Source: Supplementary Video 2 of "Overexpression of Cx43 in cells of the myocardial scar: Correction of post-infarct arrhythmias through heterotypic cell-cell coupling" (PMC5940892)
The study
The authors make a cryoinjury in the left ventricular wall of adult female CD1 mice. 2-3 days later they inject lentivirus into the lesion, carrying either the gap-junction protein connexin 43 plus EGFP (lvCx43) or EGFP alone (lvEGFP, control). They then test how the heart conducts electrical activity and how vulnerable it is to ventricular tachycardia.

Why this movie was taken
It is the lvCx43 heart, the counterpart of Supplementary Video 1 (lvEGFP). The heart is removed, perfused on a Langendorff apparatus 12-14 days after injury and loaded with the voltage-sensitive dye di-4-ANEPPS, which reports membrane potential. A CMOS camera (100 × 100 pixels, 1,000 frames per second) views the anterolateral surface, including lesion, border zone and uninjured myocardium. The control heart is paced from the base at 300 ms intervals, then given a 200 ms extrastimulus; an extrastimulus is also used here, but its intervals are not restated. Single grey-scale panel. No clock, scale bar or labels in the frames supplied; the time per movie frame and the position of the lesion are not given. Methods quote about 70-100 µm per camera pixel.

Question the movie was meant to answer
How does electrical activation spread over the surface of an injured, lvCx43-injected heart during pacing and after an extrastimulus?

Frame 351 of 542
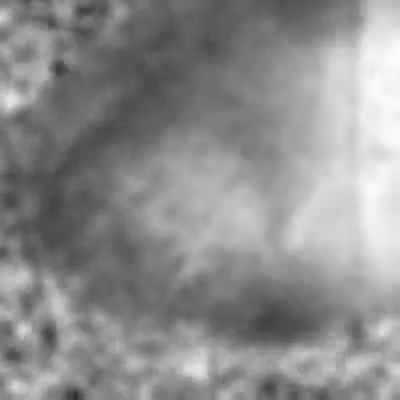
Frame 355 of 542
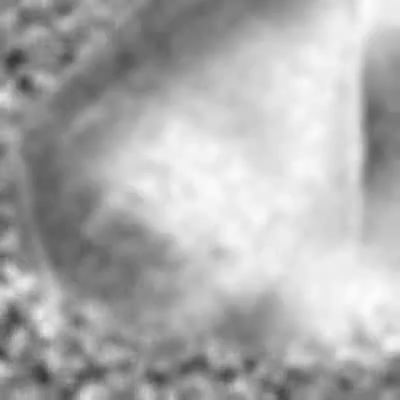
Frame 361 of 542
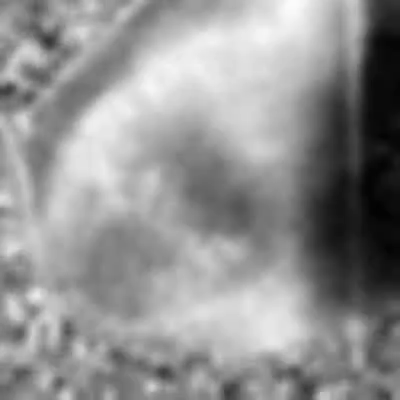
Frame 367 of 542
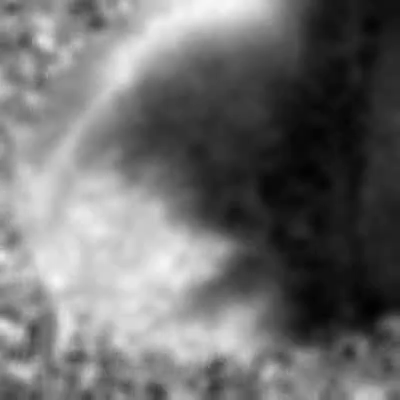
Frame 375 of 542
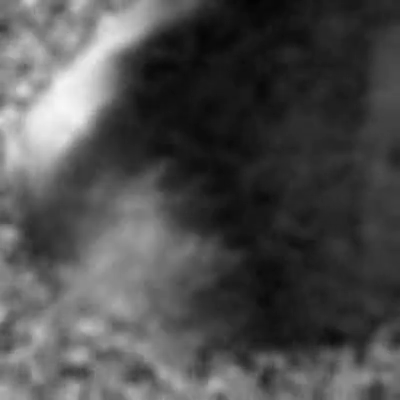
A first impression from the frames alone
The apical zone shows a weak early step followed by a full late depolarisation. Seen: at 355-361 the zone is intermediate, above rest but far below its neighbours, and forms a dim island inside active muscle. It then becomes uniformly bright at 367-371 while mid-wall muscle is dark. The same two stages occur at 61-67 and 211-217. Inference: the early step may be passive current or light from neighbouring or deeper muscle, and the late step surviving myocytes that reach threshold after slow entry. A purely passive scar should not outlast its neighbours so strongly. If per-pixel scaling was used, the late step could look larger than it is.

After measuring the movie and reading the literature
Heart-tip patch shows two activation steps per beat
In all four paced beats of one injured mouse heart, a patch near the tip shows a small early signal in step with nearby muscle and then its own larger signal about 30-55 ms after the pacing side; since the movie seems to show how fast voltage changes rather than voltage itself, this looks like a slow foot before late activation, mixed with signal from neighbours, and not a response that outlasts the muscle.

What could not be tested comes first: there are no raw dF/F traces, no uncoupler, no histology of this heart, and the control movie's lesion is too noisy to compare. So the two-stage pattern is established for one heart; its cells and mechanism are not.

The pattern is there in 4 of 4 beats. In an apical patch, 409-410 of 416 pixels in each regular beat, and 368 of 416 in the extra beat, show a small early phase followed by a larger late one. The late peak follows the pacing side by about 16 frames, and by 27.5 after the extra beat; at roughly 2 ms per frame, inferred from the stated pacing, that is 32 and 55 ms.

The brightness should not be read as voltage. Pulses are followed by a dip below rest, and summing the trace gives a fast-rising, slowly decaying curve much like the plotted dF/F traces of what looks like the same heart. The areas do not balance exactly, so I call it derivative-like. Each pixel is also stretched to its own range. The early 'intermediate' level is then a slow foot of about a tenth to a fifth of the final deflection, and the dark mid-wall is repolarising. The patch is activated later, and its pulse is barely longer than its neighbours'.

At the mid-wall edge, the two phases are a mixture of two signals. At 8 of 8 sites, a sum of mid-wall and zone traces beats any single shifted wave, and its weights predict the extra beat. At the upper edge, ordinary propagation fits almost as well. In the centre, the foot of the extra beat lasts longer than mixing of mid- and upper-wall signal predicts, so slow charging or later neighbours must contribute.

The late part may come from surviving muscle, which I favour, or from coupled non-muscle cells, as the authors argue. They report lesions without myocytes and Fig. 2f shows a thin, pale lesion in another heart. Their two outlines of the lesion differ over this patch.

The paper plots the sequence in Fig. 4b and a delayed, smaller infarct signal with a single upstroke in Suppl. Fig. 5b, without discussing two stages. Double derivative peaks are already treated as dissociated activation in infarcted-heart mapping, and slow, delayed scar signals are known. This is a new case of a known kind.

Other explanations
Origin of the late part (first two compete; both compatible with mixing):
1. Surviving or border-zone myocytes reached late, after a passive foot: about 60%. For: steep, rate-dependent late part (lag 32 to 55 ms); the patch is inside the Fig. 4b circle but at or below the Suppl. Fig. 5b ellipse (visual registration). Against: authors report no myocytes in lesions, and Fig. 2f shows a thin, pale lesion in an lvCx43 heart, not this heart, which also weakens a deep-muscle layer. Tests not possible here: registered histology, microelectrodes.
2. Passive spread through Cx43-coupled non-myocytes: about 25%. For: authors' reading; small, slow scar signals in Mahoney 2016; sustained extra-beat foot. Against: the late peak trails mid-wall by 14-22 frames, though it could follow later muscle at left or top.
3. Contraction artefact: about 8%. No uncoupler in the Methods passages read. Against: same sign across the patch, AP-like integral, shifts with the extra beat. Test not possible: no blebbistatin recording.
4. Display or filter artefact making two stages: about 5%. The same filter gives single pulses elsewhere; it does exaggerate the late stage. Test not possible: no raw dF/F.
Remainder unassigned.

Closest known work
Nearest: PMC9901579 (passages read): two derivative peaks in one optical upstroke treated as two activation events ('local disassociated conduction patterns'), sheep including an infarcted heart with a late-activated apical scar. Same measure and phenomenon; differs in species and no Cx43. Left as new: one example in a mouse cryolesion with lvCx43, with the delay growing on one extra beat.
PMC4886689 (passages read): mouse cryoinjury scar follows myocytes with small, slow, prolonged signals; no second late stage in passages read.
PMC6199960 (passages read): rat infarct zone, slow upstrokes (9.1 against 2.2 ms), delays 11.9±9.4 ms.
PMC4400155 (passages read), PMC6798176 (passage read): scatter, depth and averaging shape optical upstrokes.
PMC7018966 (opened, search words not matched).

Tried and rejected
Noise and repeated frames: rejected. Control comparison: inconclusive. Brightness as membrane voltage: rejected on undershoot and integral, although areas do not balance. One moving wave: worse at 8 of 8 mid-wall border sites, not excluded at 4 of 4 upper sites. Scatter from mid- and upper wall as full cause of the central foot: fails late in the extra beat. A three-neighbour fit gave R2 0.99, but with a negative weight and without a held-out test. My earlier statement that the early peak barely moves with the extra beat is narrowed: it moves by about 2-10 frames relative to pacing, against 11 for the late peak. Matching Fig. 4b's 8 ms spacing to frames: not resolved.

